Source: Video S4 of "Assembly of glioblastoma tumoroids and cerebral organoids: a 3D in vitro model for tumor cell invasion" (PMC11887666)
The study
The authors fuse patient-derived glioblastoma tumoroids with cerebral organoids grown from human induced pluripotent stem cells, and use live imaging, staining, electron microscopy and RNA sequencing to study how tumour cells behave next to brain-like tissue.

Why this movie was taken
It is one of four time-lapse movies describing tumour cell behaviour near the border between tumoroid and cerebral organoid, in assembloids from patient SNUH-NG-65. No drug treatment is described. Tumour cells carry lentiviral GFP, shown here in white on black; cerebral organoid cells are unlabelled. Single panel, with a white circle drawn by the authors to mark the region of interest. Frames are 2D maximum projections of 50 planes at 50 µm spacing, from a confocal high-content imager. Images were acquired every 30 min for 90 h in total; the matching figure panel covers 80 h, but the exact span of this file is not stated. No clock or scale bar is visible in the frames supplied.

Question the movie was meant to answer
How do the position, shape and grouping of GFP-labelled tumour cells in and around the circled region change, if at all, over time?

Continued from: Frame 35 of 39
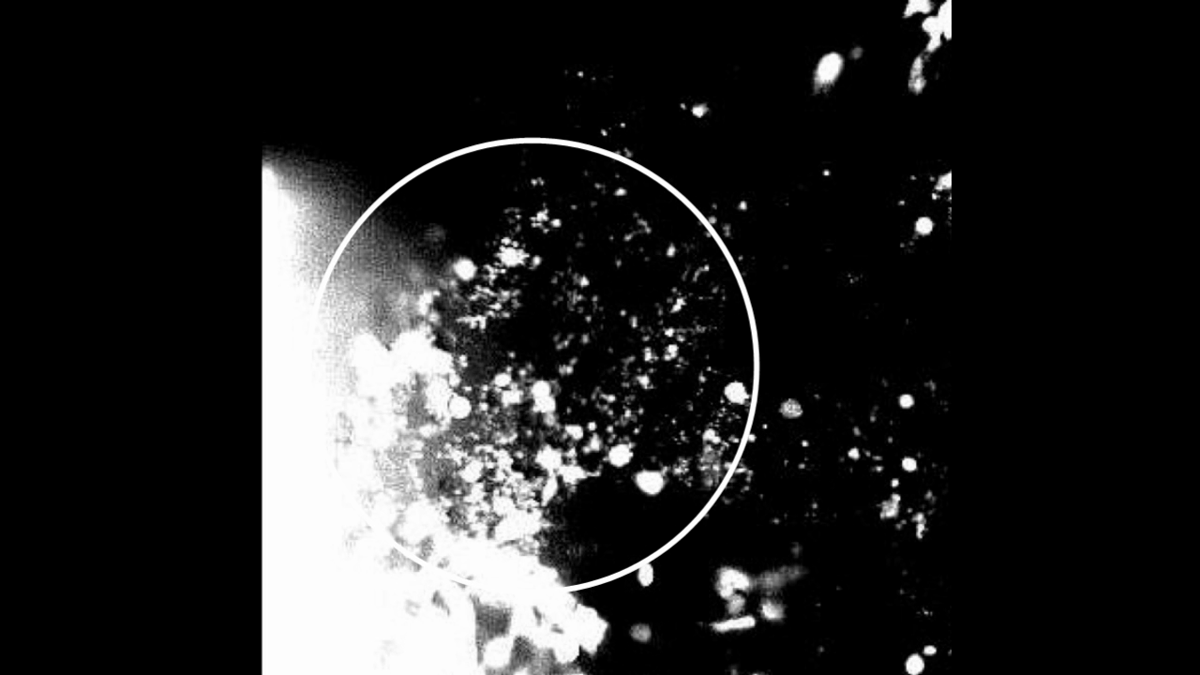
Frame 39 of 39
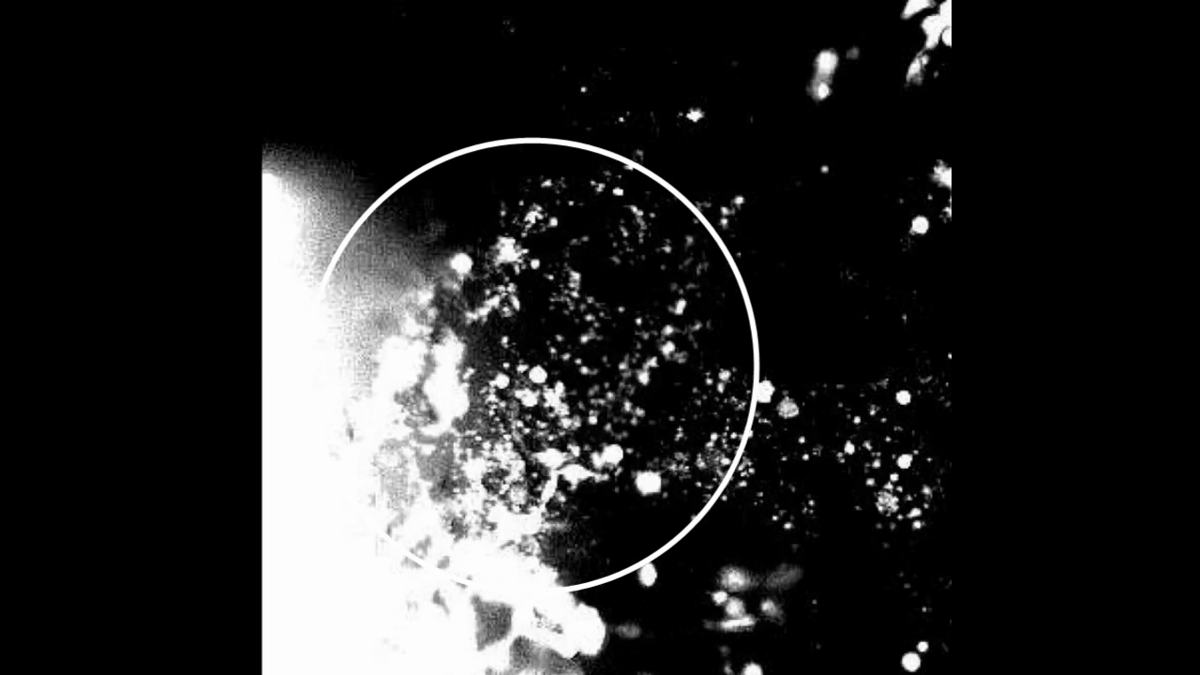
Tumour cell debris remains abundant inside and beyond the circled region, while surviving cells keep changing shape and making contacts. On the far side, GFP beads are again as numerous around the granular patch as before their brief dip, so this is mostly a return rather than a new wave; some may be apoptotic bodies dispersing.

The rounded body that had been shifting outward crossed the region's far edge, moving about one and a half diameters in one step, and came to rest near a granular neighbour, becoming rougher in outline. Its earlier outward steps make one migrating or displaced cell likely, but a smaller body near its old position keeps replacement possible. Along the dark pocket, tapered cells of the lower cluster remain joined, and the smaller smooth cell became lobed beside them, suggesting live, adhesive cells amid debris. The larger smooth cell barely moved.

Beyond the region, the upper cell elongated into two unequal bodies joined by a dim bridge: division, budding or overlap could explain this. The linked strand beyond it is still in place.

The mass's margin has opened gaps around an elongated clump, but the band ends in a blunt lobe. Overall, this movie shows local loosening, reshaping and probable death more clearly than a sustained invasive front.

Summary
GFP-labelled glioblastoma cells remained a dense mass beside the circled region while individual cells reshaped and material accumulated inside it. Glioblastoma cells are known to invade with actin-rich protrusions, but those of the lower band were mostly short-lived. No clock is visible, so times are frame numbers. The 39 frames hold only 24 different images, the rest being repeats; spread over 80–90 h, which is unconfirmed, images would be about 3.5–4 h apart, long enough for cells to move unseen.

At frame 1, the interior held almost no resolved tumour cells. A curved process from the lower band was visible by frame 2, and about twenty specks by frame 7. A loose cell group formed by frame 12 and split by frame 17. By frame 20, bodies filled much of the gap beside the band, a rounded cell followed since early in the movie had given way to beads, and specks in the dark interior had trebled since frame 17. By frame 25, new beads were concentrated around the lower cluster, while some cells stayed intact. Beads beyond the far edge roughly doubled by frame 32, dipped at frame 35 and returned, while nearby cells still changed shape. Fragmentation is probably apoptosis, but depth or tissue shifts contributed: a far-corner cell group almost vanished at frame 4 and came back.

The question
Partly answered. The circled region changed from nearly empty of resolved tumour cells (frame 1) to holding specks and a few bodies (frame 7), mixed cells and beads (frame 20), then abundant beads with surviving cells (frames 30 and 39). Individual cells became spindle-shaped, lobed or rounded, and groups formed and separated; contacts in the lower far-side group changed repeatedly (frames 7–39), whereas far-corner cells joined into chains and a strand that lasted (frames 14–39). The band advanced only briefly, ending in a blunt lobe. One rounded cell moved outward by about two diameters (frames 25–35) and probably crossed the far edge by frame 37, against its neighbours' drift, so single-cell movement or local displacement did occur. The movie does not show where most material came from: few cells could be tracked, saturated GFP hides the mass's interior, and 50 µm plane spacing makes movement in depth hard to separate from arrival.

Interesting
First, beads accumulated and remained through frame 39 rather than visibly clearing. If they are apoptotic bodies, clearance may be weak, perhaps because many brain organoid models lack microglia [PMC12528120], although microglia can arise in some cerebral organoids [PMC6177485]; vesicles are an alternative. Confidence is moderate for fragmentation, low for the cause. A caspase-3/7 reporter, finer z-sampling and added microglia would test this.

Second, a dark pocket beside the lower band stayed nearly free of beads and cells from frames 20 to 39, even after the process lining it shrank. It could be compact organoid tissue, matrix or a fluid space. The exclusion is fairly clear in projection; its cause is unknown. Labelling organoid cells and staining laminin would distinguish these.

Third, a granular, cell-sized body just beyond the far edge can be followed from frame 20 to 39, moving less than its own diameter and never dispersing. It could be a stalled dying cell, a vacuolated tumour cell or an organoid cell that engulfed GFP debris. Confidence is fair that it is one object, low for what it is. Organoid-cell labels, a pH-sensitive debris dye and correlative electron microscopy could decide.

